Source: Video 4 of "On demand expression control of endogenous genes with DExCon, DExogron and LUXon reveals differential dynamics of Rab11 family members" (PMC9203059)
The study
The authors insert fluorescent proteins at the endogenous genes of the Rab11 family, small GTPases of recycling endosomes, in A2780 human ovarian cancer cells. In their DExCon version a TRE3GS promoter is inserted too, so that the tagged protein is made only when doxycycline is given.

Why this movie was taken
To image both tagged proteins live in cells migrating in 3D cell-derived matrix, with and without the inserted promoter. mNeonGreen-Rab11a is green, mCherry-Rab11b is red. Far left panel: double knock-in under the endogenous promoters, merge, 500 ms exposure per channel. The other three panels show one field of double DExCon cells after 24 h doxycycline: merge, green alone, red alone, 100 ms exposure per channel. Spinning disc confocal, 63x, same laser settings; gain and exposure differ. Frames about 1.5 s apart; total 2.25 min (left) and 4.4 min (right); the movie plays about 10 s per second. No clock is printed. Scale bars 20 µm. Whether the shorter left recording stops or repeats is not stated.

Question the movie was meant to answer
How do the two tagged proteins appear, and how are they distributed and moving over time, in each kind of knock-in cell?

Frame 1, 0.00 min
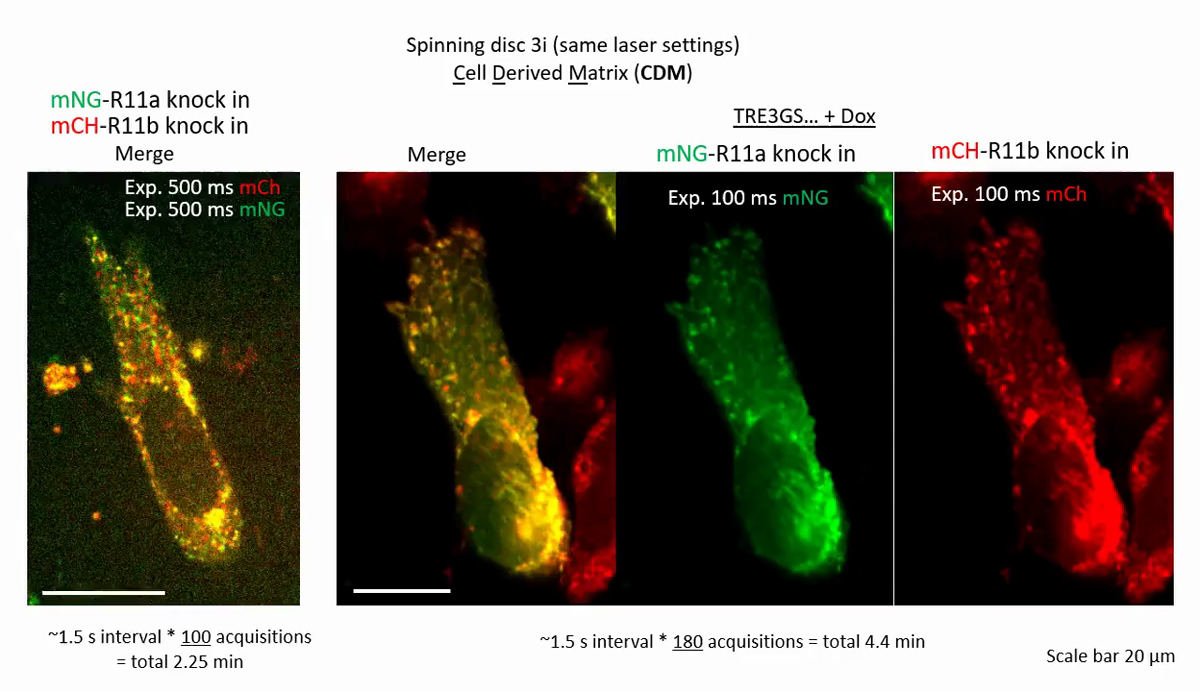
Rab11a and Rab11b are closely related small GTPases that, when GTP-bound, sit on recycling endosomes and recruit effectors and motors, which return internalised receptors such as integrins to the plasma membrane. In cells migrating through matrix, this traffic is thought to supply the protrusion. Here both proteins are tagged at their own genes, so the movie asks where each resides and how its carriers move, at native expression and when doxycycline drives transcription through TRE3GS.

Both cells are elongated, with the nucleus toward one end and a long extension at the other, probably the leading protrusion. In the endogenous-promoter cell, Rab11a and Rab11b mark discrete vesicles along the extension, with shared clusters at a front shoulder of the nucleus and behind it. Some vesicles look single-labelled, but carriers moving between exposures could separate the two signals.

The induced cell gives a strong signal at one-fifth the exposure, consistent with higher expression, though gain also differs. Both proteins concentrate in a pool beside and over the nucleus, with short tubule-like elements, in a smaller body at one front shoulder of the nucleus, and in puncta along the protrusion to its tip. The hazier signal between them probably includes cytosolic Rab and out-of-focus membrane. Three neighbours show mCherry-Rab11b with no detectable mNeonGreen-Rab11a and a fourth carries both, so the two tagged genes are not equally expressed in every cell.

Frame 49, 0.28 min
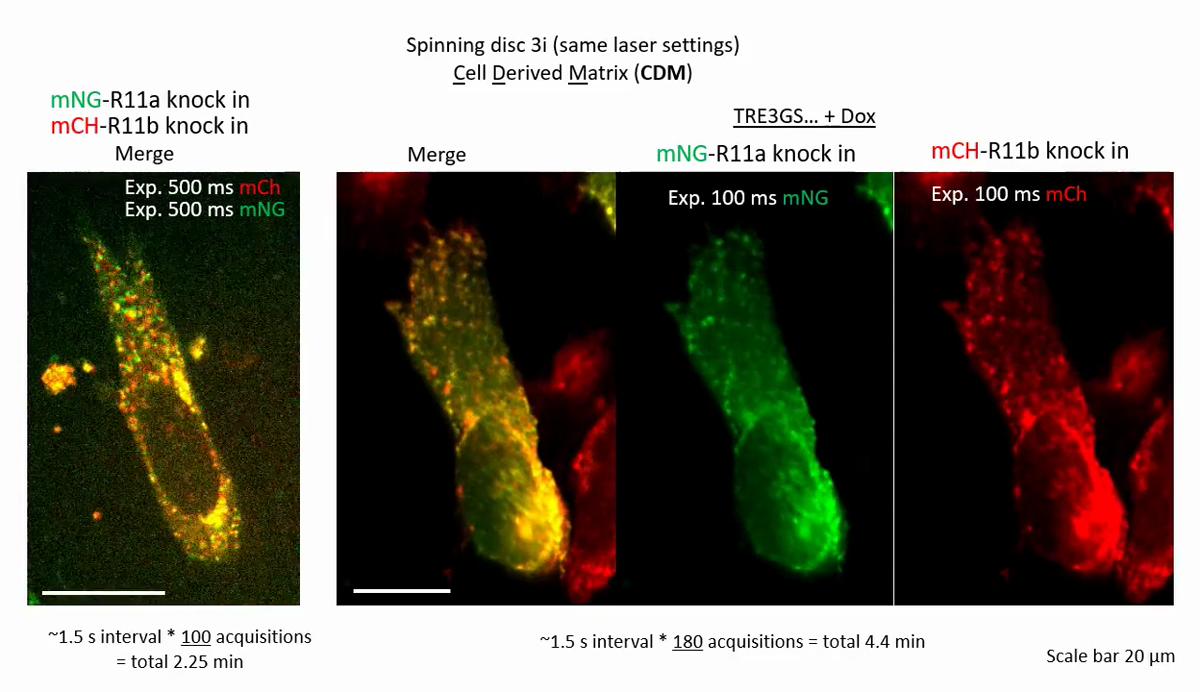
Recycling carriers are redistributing within seconds while the larger Rab11 compartments hold their place. In the endogenous-promoter cell, puncta along the extension keep changing pattern over about 17 s, but the shared clusters beside and behind the nucleus persist and the cell tip does not clearly advance. This fits a relatively stable pericentral recycling compartment exchanging small carriers with the periphery, probably along microtubules by kinesin and dynein, which Rab11 effectors can recruit (PMC9081326), with some myosin V movement on actin. Puncta are too crowded here to assign a net direction.

Rab11a and Rab11b overlap in the slow clusters, yet often appear as neighbouring single-labelled spots in the extension. Motion explains much of this. The Rab11b pattern matches Rab11a better in the same acquisition (correlation about 0.69) than it matches itself in the next one (0.54), and it matches the following Rab11a image better than the preceding one. The channels were therefore probably exposed in turn, Rab11a first, while largely shared carriers moved on.

In the induced cell, the juxtanuclear pool and the body at the nuclear front shoulder also persist as protrusion puncta rearrange. A line of both Rabs follows the opposite nuclear flank forward from the pool, probably a tubule bundle, a file of endosomes or the cytoplasmic margin seen edge-on. Both proteins also appear along a thin line across the protrusion, either a tubule or several aligned carriers.

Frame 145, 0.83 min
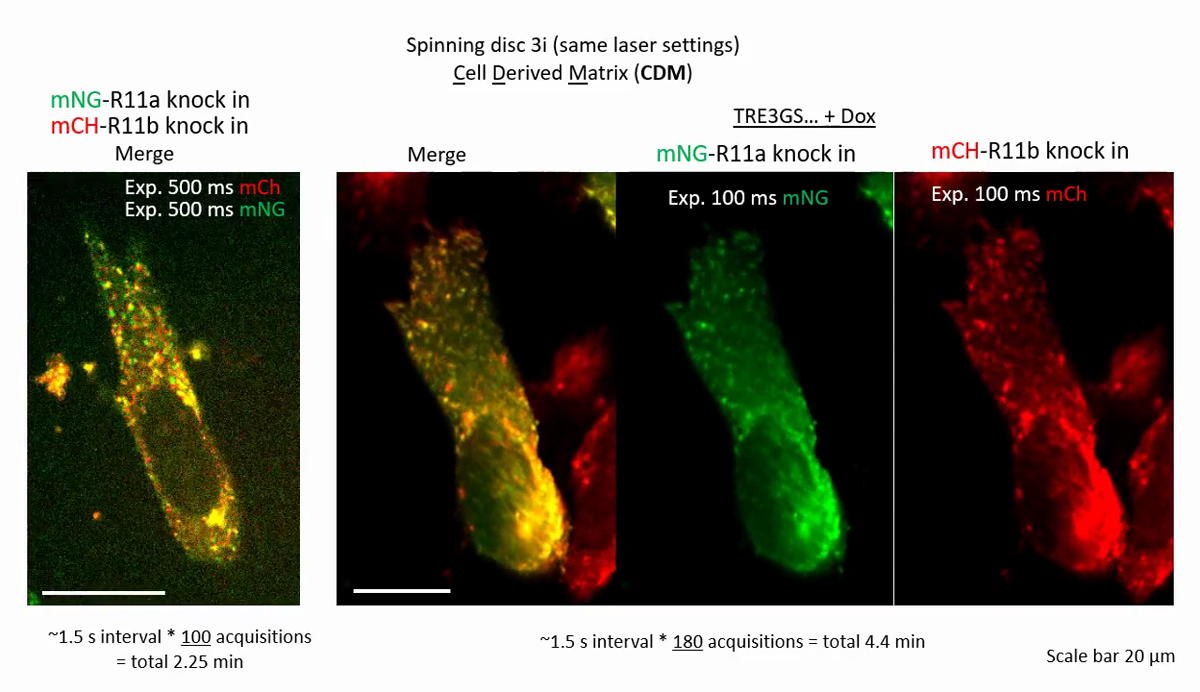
Rab11 carriers begin to move up into the longer of the endogenous-promoter cell's two front prongs. The foremost puncta, carrying both Rabs, shift about 0.7 µm toward its tip over these 33 s, mostly in the second half. The prong may be lengthening, or carriers may be entering membrane already there; no membrane marker separates these. Behind them the Rab11a/Rab11b clusters at the front shoulder of and behind the nucleus persist with only modest reshaping, whereas puncta in the extension rearrange repeatedly. Smaller carriers line both flanks of the nucleus, where the thin cytoplasm could provide a route between the two pools, although no single carrier can be followed from one to the other.

In the induced cell, the line across the protrusion has gone while the juxtanuclear pool, the front-shoulder body and the flank line remain. The cross line's transience fits a tubule that moved or broke up, or carriers that were briefly aligned, and argues against a fixed structure. Curved strands of both proteins still lie over the nucleus, probably recycling tubules extended along microtubules. At the protrusion tip, both Rabs now outline a small loop, possibly a ruffle or large endocytic vacuole, or simply neighbouring vesicles. This cell's leading edge has not clearly advanced, so its traffic is faster than its net migration.

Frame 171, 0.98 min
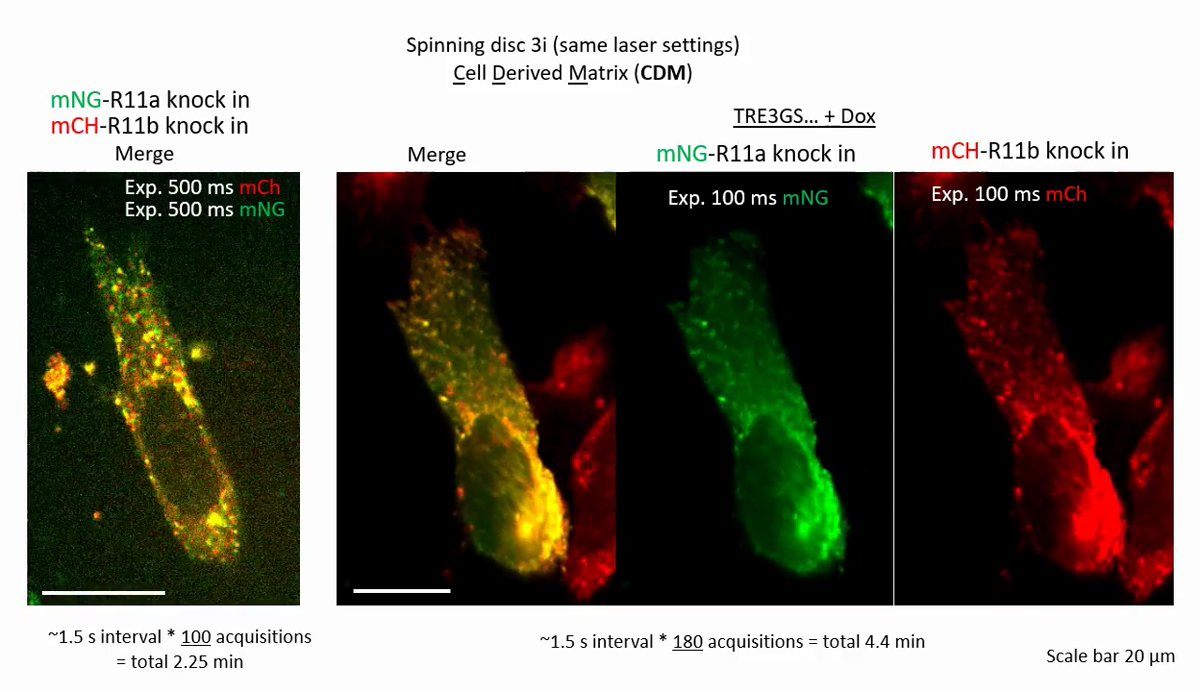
The recycling compartment ahead of the nucleus appears to send out a short-lived tubule in the endogenous-promoter cell. Over the first few seconds, the cluster carrying both Rab11a and Rab11b tapers into a thin tail about 5 µm long along one nuclear flank. By the end the tail has shortened, leaving the cluster more rounded. Motors pulling membrane along a microtubule could produce this, followed by retraction or scission, although carriers briefly lined up or a focus change could look similar. No released carrier can be identified. The cluster behind the nucleus stays in place. Overlap of the two Rabs in the extension barely changes. The foremost puncta in the longer prong move on by another 0.5 µm, so delivery toward that tip, or growth of the prong itself, continues.

In the induced cell, the tip loop is fading, so it was transient, like a ruffle or a chance grouping of vesicles. Short oblique streaks of both Rabs lie in the protrusion, probably small tubules or aligned carriers, while the juxtanuclear pool persists.

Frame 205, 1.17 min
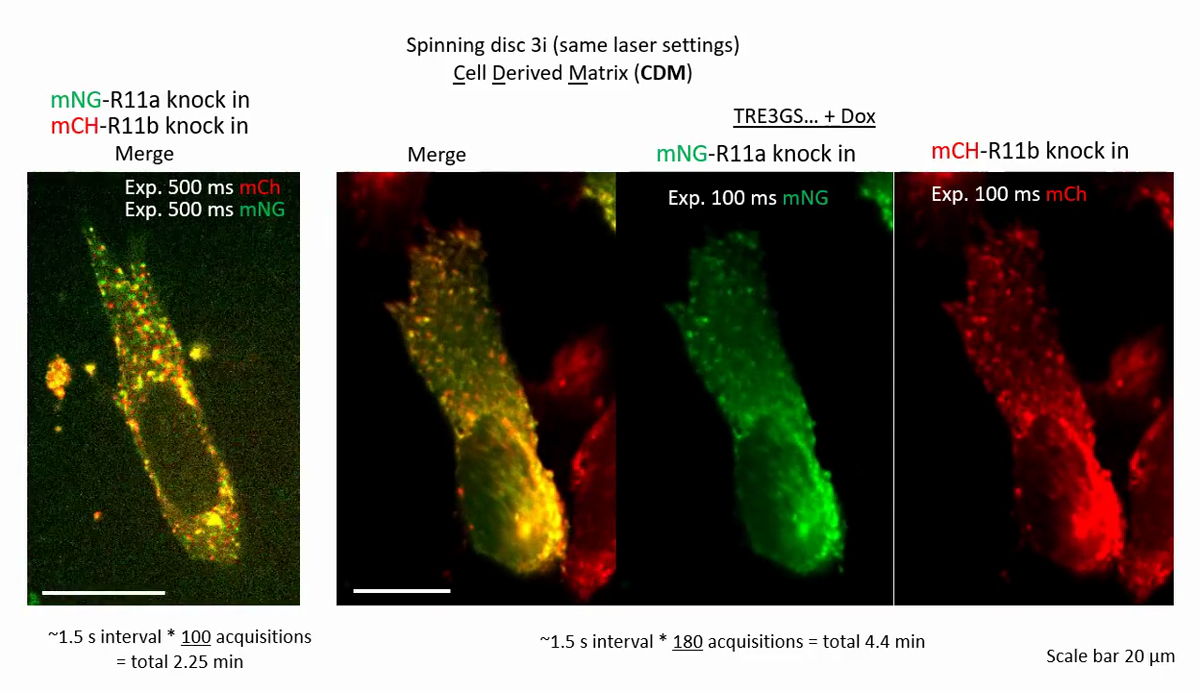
The compartment ahead of the nucleus keeps its bulk in the endogenous-promoter cell after withdrawing its tail. The band hugging the front shoulder and flank of the nucleus is about a third smaller than before, but large bodies carrying both Rab11a and Rab11b remain at the base of the extension through these 11 s, changing shape and position. Membrane drawn out along the flank may thus have returned toward the cluster or left along the flank, which cannot be told apart here. The cluster behind the nucleus stays put. Overlap of the two Rabs in the extension is as high as in the last interval, so apparently single-labelled puncta are no more common.

The foremost puncta of the longer prong now pause after their earlier advance. In the induced cell, the oblique streaks give way to mostly compact puncta scattered through the protrusion, consistent with tubules shortening or breaking up, or aligned carriers separating. Curved strands of both Rabs still cross the nucleus beside the persistent pool, so the tubular network there appears longer-lived than most protrusion carriers. Both Rabs also line a small dark gap at the cell margin beside the front shoulder, roughly 2 µm across, perhaps a vacuole or a fold of the cell edge.

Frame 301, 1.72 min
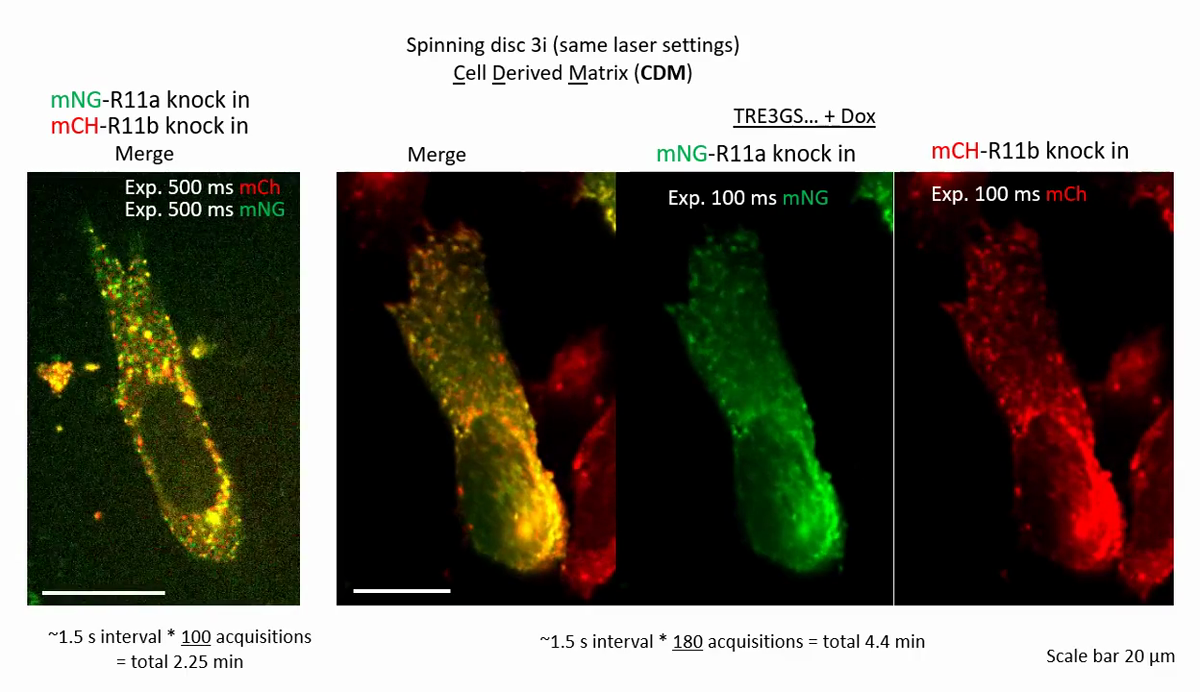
The forward Rab11 compartment behaves as a standing cluster with shifting parts. In the endogenous-promoter cell, large bodies carrying both Rab11a and Rab11b stay at the base of the extension throughout these 33 s, and they keep changing shape and number. Endosomes repeatedly gathering and separating, perhaps as dynein and kinesin pull against each other, could explain this, as could movement through the optical section. The flank band shrinks further toward the end while the base keeps its bodies, and the front shoulder becomes richer in Rab11b even though mCherry fades the faster tag here; partial sorting is possible. The cluster behind the nucleus holds its position, but its bright area grows and shrinks noticeably, so it too is exchanging or refocusing membrane.

The extension's end shows two prongs with puncta along the notch between them. The foremost puncta of the longer prong make one brief excursion toward the tip but end where they started, so neither prong gains ground here.

In the induced cell, short streaks again mix with puncta in the protrusion, while the juxtanuclear pool, the flank line and the strands over the nucleus remain, consistent with continuing exchange around a stable store. A few puncta are not fleeting: a spot carrying both Rabs at the protrusion's edge becomes prominent and stays put.

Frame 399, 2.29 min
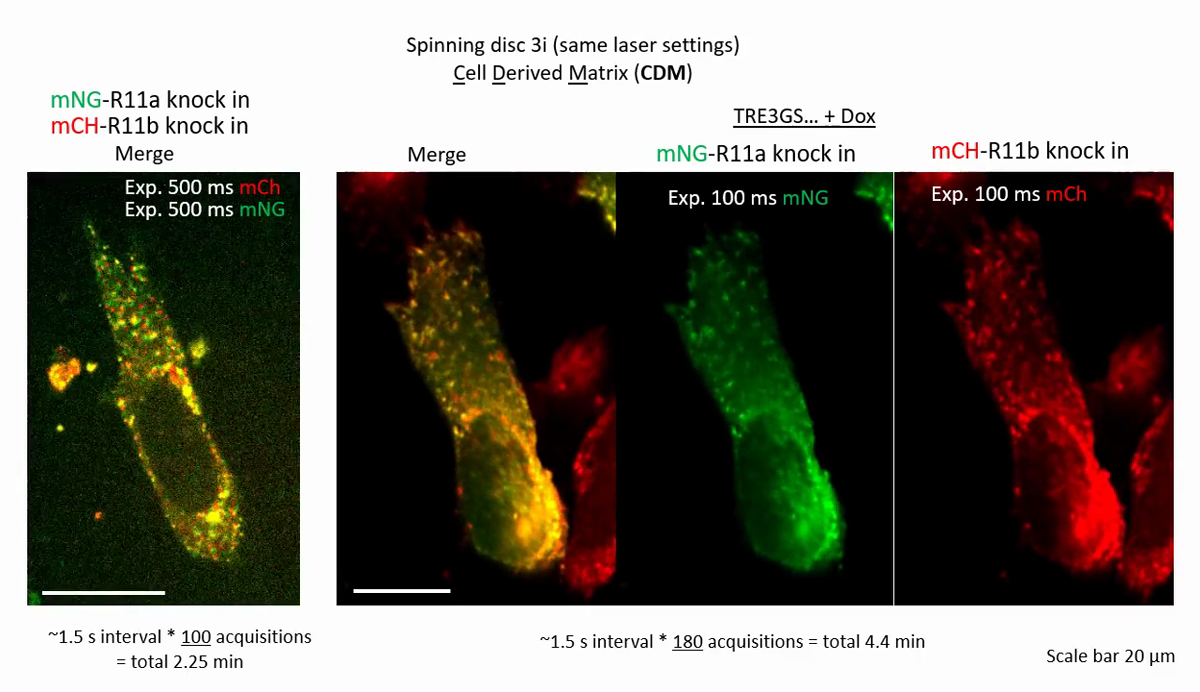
The forward Rab11 compartment in the endogenous-promoter cell shifts weight from the base of the extension to the nuclear flank. The large bodies at the base dim briefly, recover by about 2.06 min and then decline, while the band carrying both Rab11a and Rab11b along the adjoining flank grows from about 5 to nearly 8 µm². This restores a band that has lined this flank all along and had thinned, so it is a regrowth and not a new structure. Dynein-driven gathering of recycling endosomes, or their fusion, could produce it, though bodies cannot be followed into the band and a focus change could contribute. The band's front end stays relatively rich in Rab11b although mCherry is the tag that fades faster in this cell, which suggests partial sorting of the two Rabs, or motion between exposures. The rear cluster stays put. The foremost puncta of the longer prong edge forward by about half a micrometre and then slip partly back.

In the induced cell, both Rabs now mark more distinct spots and short curved streaks through the protrusion, consistent with larger carriers or short tubules entering the focal plane. The spot at the protrusion's edge holds its place. The juxtanuclear pool still persists, so the carriers change without visibly depleting it.

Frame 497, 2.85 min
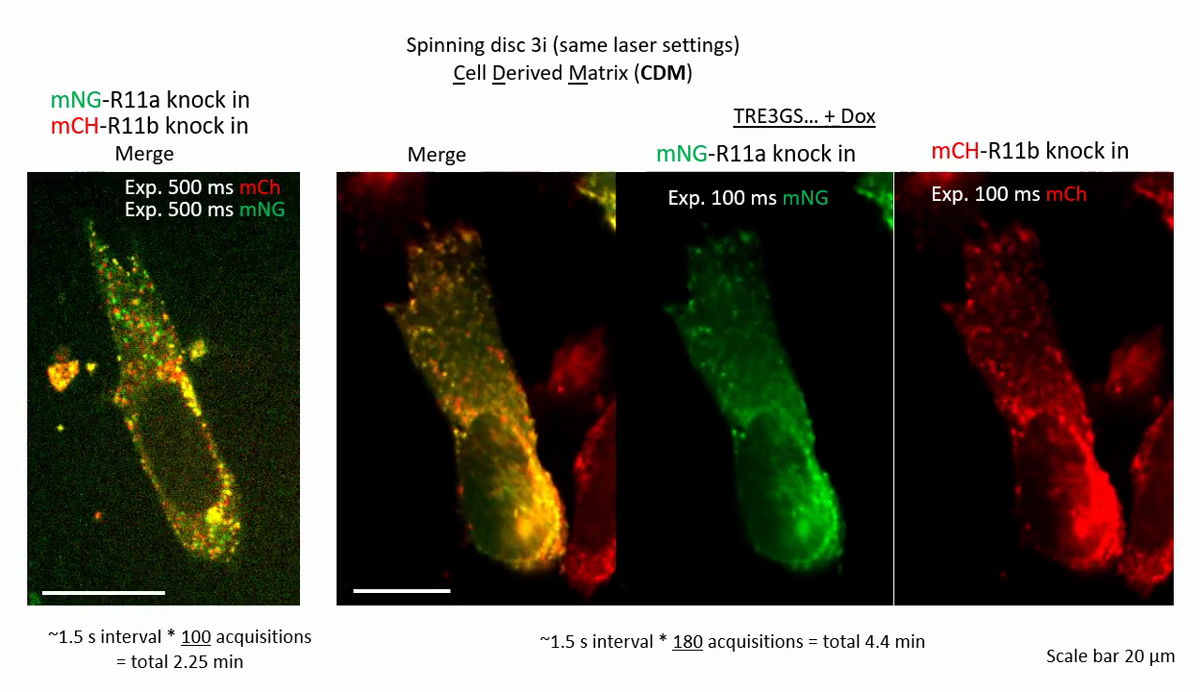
Rab11 carriers in the induced cell turn over while its juxtanuclear compartment stays put. The large spots and curved streaks carrying both Rabs in mid-protrusion give way to smaller, fainter puncta. Because Rab11a and Rab11b lose these structures together, they probably share many of the carriers, which may have shortened, split or left the focal plane; bleaching adds to the dimming, faster for Rab11a. The bright spot at the protrusion's edge nevertheless stays in place, so some carriers are tethered for longer.

At one front shoulder of the nucleus, the body rich in Rab11b that has been there from the start spreads and brightens about 17 s in, then splits into neighbouring spots, consistent with endosomes clustering and separating at a lasting site. Along the opposite flank, the line of both Rabs running forward from the pool continues as before, joining the pool to the protrusion's base.

The tip keeps its puncta but does not clearly advance. The endogenous-promoter cell changes at first, then looks identical from about 2.45 min, after its 100 acquisitions. Its recording has stopped, so this stillness is not arrested traffic.

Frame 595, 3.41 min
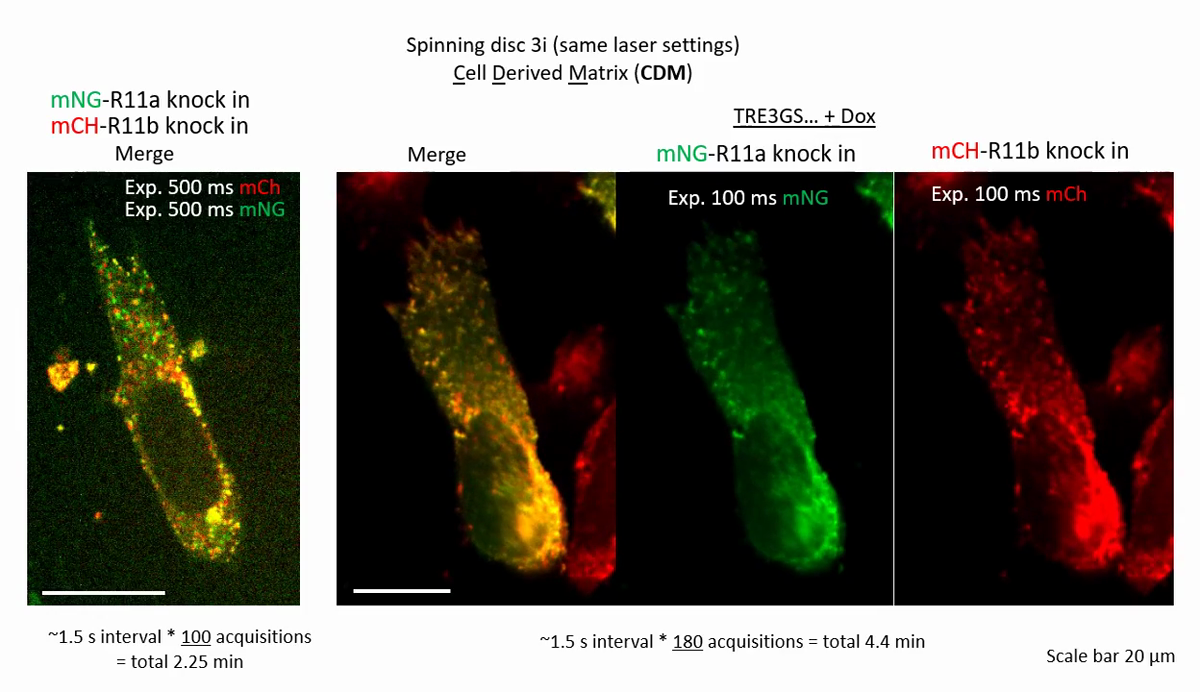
Rab11b endosomes form a second cluster in the induced cell. From about 3.1 min a Rab11b-rich group stands out at the cell margin, roughly 4 µm farther out than the older body at the nuclear front shoulder, and by the end the two lie side by side. The older body has split into several spots but has not gone, so membrane may be passing between the two sites, although no single body can be followed across. Rab11a is present in both but weaker. Some of that difference is uneven bleaching, because Rab11a has faded more than Rab11b throughout this cell.

The line along the opposite nuclear flank is still there, carrying both Rabs, and looks somewhat sharper. It has outlasted all the streaks in the protrusion, so a bundle of tubules, a steady file of endosomes on microtubules, or the cytoplasmic margin at the nuclear edge remain the likely readings. Fading of the surrounding haze can account for much of the sharpening.

Distinct puncta carrying both Rabs reappear through the protrusion by the end, so bleaching alone does not explain the fading in my last note; turnover or focus mattered more. The tip does not clearly advance. The endogenous-promoter recording remains frozen.

